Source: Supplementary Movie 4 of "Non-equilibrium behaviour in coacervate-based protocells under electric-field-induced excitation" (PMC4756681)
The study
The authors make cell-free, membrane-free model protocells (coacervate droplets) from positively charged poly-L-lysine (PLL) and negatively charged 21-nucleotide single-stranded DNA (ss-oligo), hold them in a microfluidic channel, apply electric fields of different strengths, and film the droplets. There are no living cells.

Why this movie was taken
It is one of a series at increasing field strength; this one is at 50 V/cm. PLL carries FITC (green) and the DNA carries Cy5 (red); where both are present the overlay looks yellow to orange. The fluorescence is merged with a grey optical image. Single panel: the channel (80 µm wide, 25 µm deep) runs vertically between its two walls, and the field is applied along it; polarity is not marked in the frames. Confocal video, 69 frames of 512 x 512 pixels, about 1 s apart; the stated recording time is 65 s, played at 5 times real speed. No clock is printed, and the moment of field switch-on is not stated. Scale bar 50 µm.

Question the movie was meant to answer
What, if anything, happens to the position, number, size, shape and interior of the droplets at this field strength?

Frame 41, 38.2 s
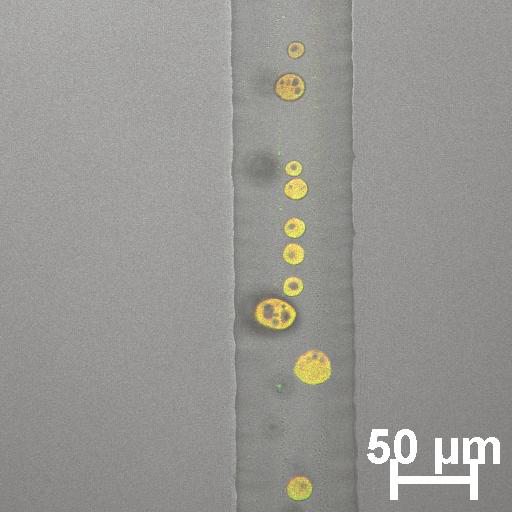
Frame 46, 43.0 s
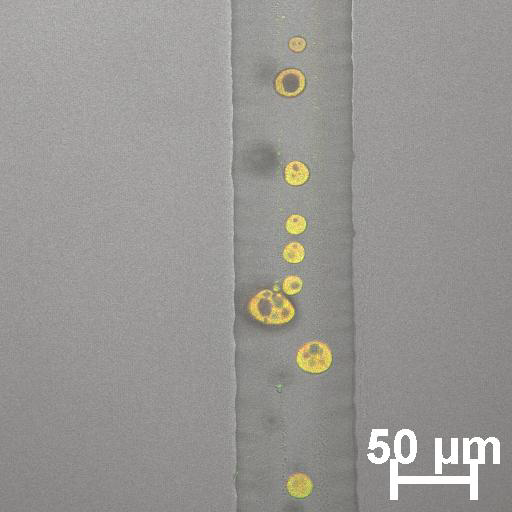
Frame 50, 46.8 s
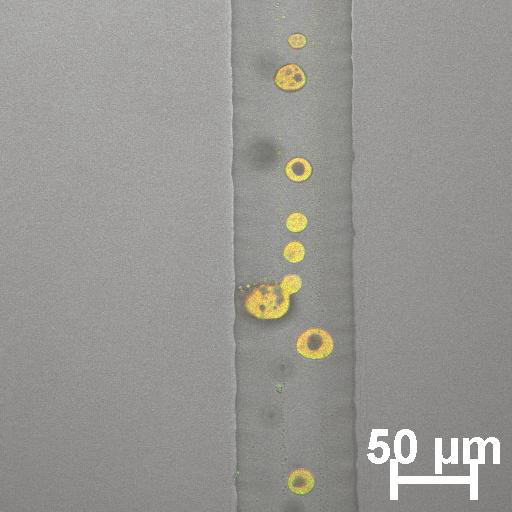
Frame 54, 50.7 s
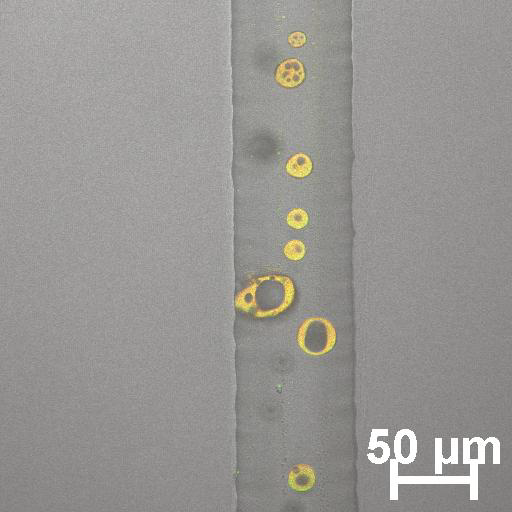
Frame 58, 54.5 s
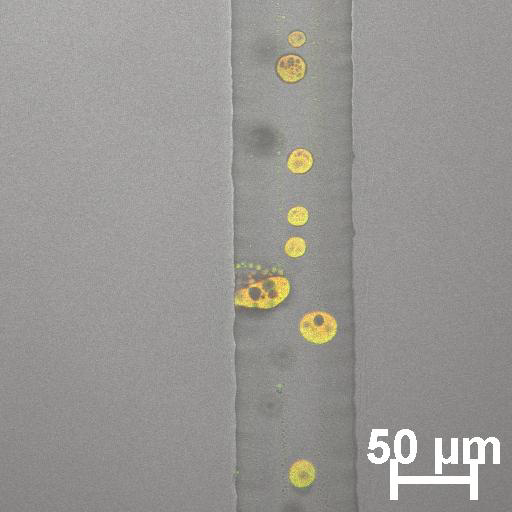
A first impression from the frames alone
Shed material organises into a regular, stationary row of PLL-rich beads across the channel, with DNA-richer beads between the row and the droplet. Specks first appear beside the droplet around 34-40 s, spread along an arc toward the wall by 46 s, look like a hazy line at 51.6 s and are clearly separate beads, spaced a few micrometres apart, by 53.5 s. Irregular ejecta would not be expected to form an even row. The outer row looks richer in FITC-PLL although it lies on the presumed anode side, where escaping DNA should travel farthest and PLL should not. Simple electrophoretic sorting of shed polymer therefore does not explain the order. One guess is a meeting front: DNA leaving this droplet meets PLL leaving the cathode-facing side of the droplets ahead, and new coacervate condenses there. Another is capillary break-up of a shed film or thread held at a flow stagnation line.

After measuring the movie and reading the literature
Model protocell sheds polylysine-rich beads in a row
Under an electric field, one large DNA-polylysine droplet sheds a short row of mostly polylysine-rich beads from the face pointing to the negative electrode, and the source paper already shows this same row in its supplement.

The row of beads is real but it is one event: 1 of 8 in-focus droplets in the 50 V/cm movie makes it. A faint haze ahead of the large droplet on the left wall becomes seven beads by frames 56-57, and the pattern then persists (correlation with the final pattern 0.92 at frame 57, at least 0.95 afterwards). Six of seven beads are greener, that is richer in PLL signal, than the parent (red/green 0.74-0.88 against 1.23); one is orange. Redder material between row and droplet is weak in my measurement, but clear in the authors' own image.

Three parts of the description are too strong. The row covers about a third of the channel. Its spacing, 4.1 µm with CV 0.20, is only suggestively regular: P runs from 0.01 to 0.17 depending on bead diameter. Most of its stillness is the field being off: a free droplet stops moving after frame 58. The beads did hold still for two to three seconds before that, perhaps because they stick to the channel floor, which is untested.

The interpretation fails on polarity. The reader took the top for the anode side; the paper marks it negative. Positive PLL leaving on that side is what simple sorting predicts. The meeting front as proposed runs backwards. A reversed version is possible, but redder beads lie nearest the parent rather than nearest a supposed DNA source ahead.

The later movies follow the same droplets. At 70 V/cm a green haze appears ahead, becomes beads, turns orange, is swallowed, and a new arc forms further up. At 100 V/cm beads fill the channel. At 30 and 40 V/cm I saw only isolated specks, though my counter is too insensitive to prove absence. I first suspected vacuole bursting as the trigger, because a large hole opens at frame 55. That did not hold: 2 of 2 later rows at 70 V/cm appear while the large vacuole is still closed. What is seen is repeated shedding and re-uptake at the cathode-facing side; the cause of the bead order is untested.

The paper already has the finding. Supplementary Fig. 2a is this very row, captioned as ejection of an array of PLL micro-particles, and the text gives the higher PLL ratio and the re-uptake. One detail is left: four of the seven beads turn from green to orange in place within about two seconds of field-on. Recompression of a spliced image does not reproduce this, but green falls more than red rises, so dye dimming, glow from the droplet and real polymer exchange remain open. Raw two-channel data would decide.

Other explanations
1. Meeting front as the reader put it (DNA from this droplet, PLL from those ahead): polarity is backwards; about 3%. Reversed version (PLL from this droplet, DNA from those ahead): about 12%. For: beads contain both polymers and intensity along the arc grows in place from 142 to about 169. Against: much of the arc has no in-focus droplet directly ahead, redder beads lie nearest the parent, and residual polymer had been replaced by buffer. The isolated-droplet test cannot be run; droplets ahead may be out of view.
2. Capillary break-up of a shed film or thread: about 25% as a contributor. For: haze precedes beads. Against: no continuous thread resolved at 1 frame/s, intensity rises rather than only redistributes, bead sizes vary and a second, fainter file is present.
3. Flow stagnation line: about 15% as a contributor; untestable here. The paper coated the channel to minimise electro-osmosis, which does not exclude local flow.
4. Vacuole bursting as trigger: about 25% as a contributor; 1 coincidence for (main movie), 2 of 2 later rows against it as a requirement.
5. Imaging artefact: under 3% for the row's existence (seen in luminance, for over 10 frames, in the next movie and in the published image).

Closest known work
Nearest: PMC4756681 (source, opened): same event, row, composition and re-uptake; left over are the spacing, the composition order, the in-place colour change and the timing relative to bursting. PMC9372540 (opened, keyword passages): stabilised coacervate droplets moved and chained by fields; the authors report no breakup in their DC experiments and the passages read show no shed bead row; it cites Soft Matter 2018 14:6514 on field-induced circulation and vacuolization, not found in PMC and not read. PMC10275875 (search opening only): vacuole growth and popping in DNA droplets, driven by enzymes, no field. PMC13616953 (search opening only): electrically formed coacervates moving from anode to cathode, different system.

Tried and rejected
Compression artefact as source of the row: rejected. 'Across the channel': rejected (about a third of the width). Anode side: rejected by Figs 1 and 2. Stationarity as field-driven: mostly rejected (field-off near frames 58-59). Vacuole bursting as necessary trigger: rejected by 2 of 2 later rows. Compression bleed as the cause of the colour flip: rejected for 4 beads, not for the middle one. Speck counts across movies: only 100 V/cm clearly stands out (up to 166); useless at low counts. Fixed-column row tracker before frame 58 and in later parts of the 70 V/cm movie locked on the droplet's edge and is not used there. The enclosed-hole count in the wall-pinned droplet at 70 V/cm misses holes touching the wall, so the burst timing was read from the frames.

